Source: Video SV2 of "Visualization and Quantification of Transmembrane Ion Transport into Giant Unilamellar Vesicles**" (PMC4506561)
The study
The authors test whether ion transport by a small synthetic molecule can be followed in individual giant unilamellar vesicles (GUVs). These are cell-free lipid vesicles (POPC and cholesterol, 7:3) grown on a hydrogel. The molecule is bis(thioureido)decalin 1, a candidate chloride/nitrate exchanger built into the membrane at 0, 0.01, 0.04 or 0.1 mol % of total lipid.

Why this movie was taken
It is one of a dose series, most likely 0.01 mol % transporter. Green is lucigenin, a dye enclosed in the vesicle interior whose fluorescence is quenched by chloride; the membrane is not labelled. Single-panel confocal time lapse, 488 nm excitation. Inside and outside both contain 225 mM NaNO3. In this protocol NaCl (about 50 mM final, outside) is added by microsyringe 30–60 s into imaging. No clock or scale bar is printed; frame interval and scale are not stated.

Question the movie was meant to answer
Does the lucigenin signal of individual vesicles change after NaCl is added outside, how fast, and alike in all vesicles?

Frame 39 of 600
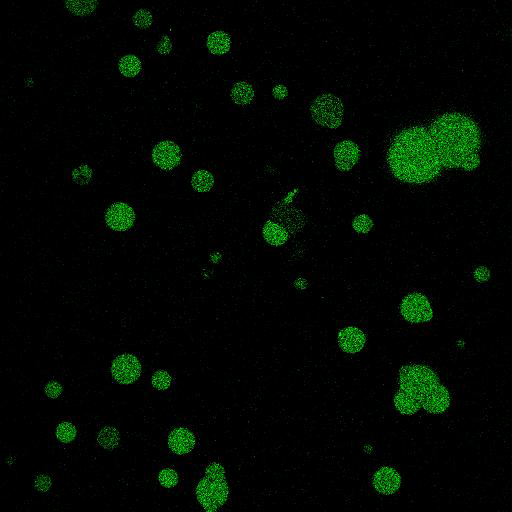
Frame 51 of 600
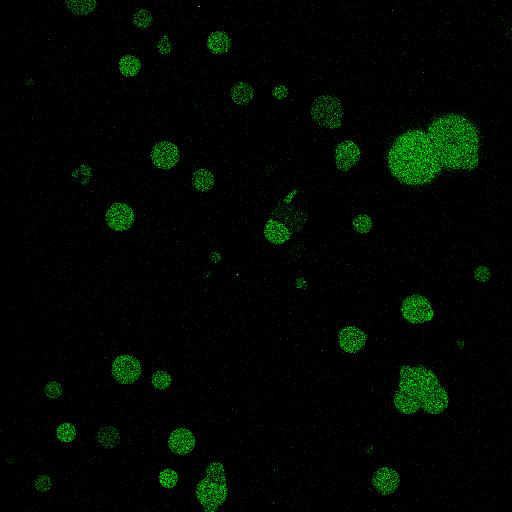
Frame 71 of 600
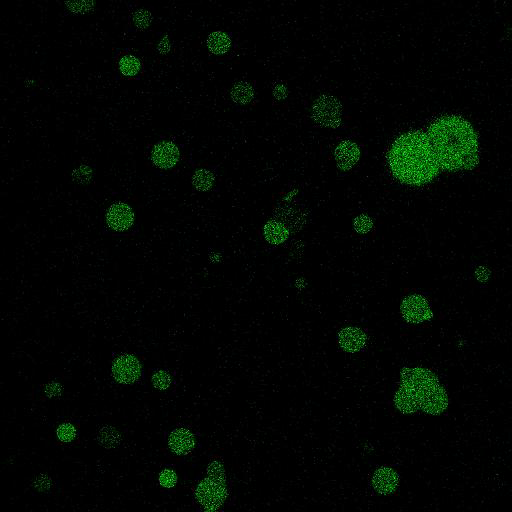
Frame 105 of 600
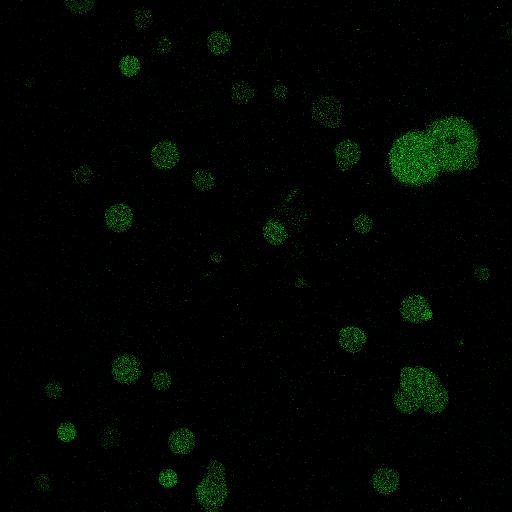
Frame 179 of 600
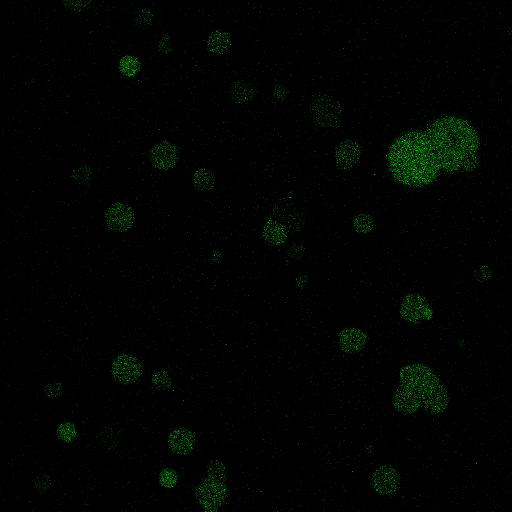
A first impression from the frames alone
Three small vesicles quench far more slowly than their size predicts. Seen: these three begin about as bright as their neighbours. At frame 105 they keep about 75–85% of their signal, against 25–55% for most others, and at the end 22–29% against about 14%. Established: exchange through a membrane should dim small vesicles first, and at this dose counting noise in transporter number should be negligible. Inference: they form a distinct slow class, most simply explained by extra bilayers, or otherwise by transporter-poor membrane from uneven mixing. One slow vesicle lies beside the fastest-dimming pale vesicle, so local salt supply cannot explain the difference. All three still shrink or stay sharp like the others, so water crosses while chloride lags.

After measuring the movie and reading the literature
Three slow vesicles: probably extra membrane layers
Three of 21 lipid vesicles measured take up chloride four to five times more slowly than their size predicts and also lose water about two to four times more slowly, which fits extra membrane layers, the explanation the authors themselves give for slow vesicles.

What could not be tested comes first. The number of membrane layers in these three vesicles is unknown, because the membrane is unlabelled. The labelled movie backs the explanation for chloride, but only partly for water.

When salt is added outside, water leaves and the vesicles shrink, while the carrier swaps outside chloride for inside nitrate and the dye dims. Small vesicles should dim first.

Three of 21 isolated round vesicles do not. They start about as bright as their neighbours, keep 77-85% of their signal at frame 105 and 23-28% at the end; the other 18 keep 16-55% and at most about 18%. After size correction they are four to five times slower than the median, with a clear gap, while the other 18 follow the size law. The observation is confirmed. Bleaching, saturation, drift and focus do not explain it.

The reader's view that water crosses normally does not hold. Final shrinkage is similar, but these three take 25-44 s against 8-14 s in the other 18. One normal vesicle has a wide interval that overlaps two of the three. Close neighbours respond promptly, and normal vesicles that are still bright give 8-12 s, so neither local salt supply nor dimming explains the difference. A membrane merely short of carrier should lose water normally, whereas stacked bilayers slow both. That step is inference. I favour extra bilayers at about 80%; unusual lipid composition is not excluded.

In the labelled movie, rim brightness tracks remaining dye (0.96, n=7), but not shrinkage time (0.32, p 0.48). The thick-rimmed vesicles A and B shrink late; the double-layered C is near normal; D and one thin-rimmed vesicle run contrary, with poor fits. A and B are also the largest. At 0.04% the single slow vesicle showed no late shrinkage, though radii there are unreliable. In SV6 the rim relation is loose. No slow vesicle occurs at 0.1% (0 of 23 objects).

The paper already reports the finding: slow vesicles, excluded from the averages, suspected to be multilamellar and tested with rhodamine lipid (Fig. 4). Supplementary Figure S7 is this movie, and its excluded vesicle 8 is one of our three. The other two are unnumbered.

What I did not find in print is the slow water loss of these vesicles. It rests on three vesicles in one movie, with mixed support elsewhere. The deciding test would be rim intensity and shrinkage speed in many labelled, round, size-matched vesicles imaged at 1 s or faster.

Overall: a real effect, most simply explained as the authors explain it.

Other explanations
Carrier-poor single bilayer (about 9%): for, chloride is slowed more than water; against, it predicts normal water loss, while the three are the slowest 3 of 21 for water.
Different lipid composition, e.g. cholesterol-rich membrane lowering both permeabilities (about 6%): not excluded without a membrane measure.
Late or weak local salt supply (about 3%): for, it would delay both; against, neighbours (42,482), (52,389), (108,437), (180,440) shrink with 8-11 s, and a supply delay of tens of seconds cannot hold chloride back for hundreds.
Size or focus error (about 1%): true radius would have to be about four times the measured one; they stay round with stable radius.
Bleaching, saturation or display (<1%): bleaching is below 7% in 20 min, no saturation, and same-frame neighbours differ.

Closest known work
PMC4506561 (source, opened, full text): same slow class, same explanation, one of the three vesicles plotted; does not analyse water loss. PMC9620405 (opened, passages only): removes multilamellar vesicles by membrane fluorescence, and separately finds two rate populations from uneven gramicidin incorporation; different ion and sensor. PMC12686261 (opened, passages only): review citing the source; no paired water and chloride slowing in those passages. PMC13636042 (not opened, search abstract only): treats multilamellarity as an artefact in water-permeability measurement. What is left as possibly new: only that the slow-chloride vesicles of this movie also shrink slowly.

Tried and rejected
Free-plateau fits: plateau and rate trade off, so I used a common plateau. Chloride onset lag: slow vesicles start at 125-148 s against 70-90 s, but the large pair also starts late (129 s), so not diagnostic. Rim against shrinkage time in SV5: not significant, with C, D and (363,425) contrary. Shrinkage in the 0.04% movie: dim radii unreliable, and the slow vesicle showed no late shrinkage. SV6: rim against residual dye loose; shrinkage not measured. The reader's claim that water crosses while chloride lags: final shrinkage is alike, the speed is not. My earlier wording that water intervals barely touch was too strong: one normal interval, [6-32], overlaps two of the three.

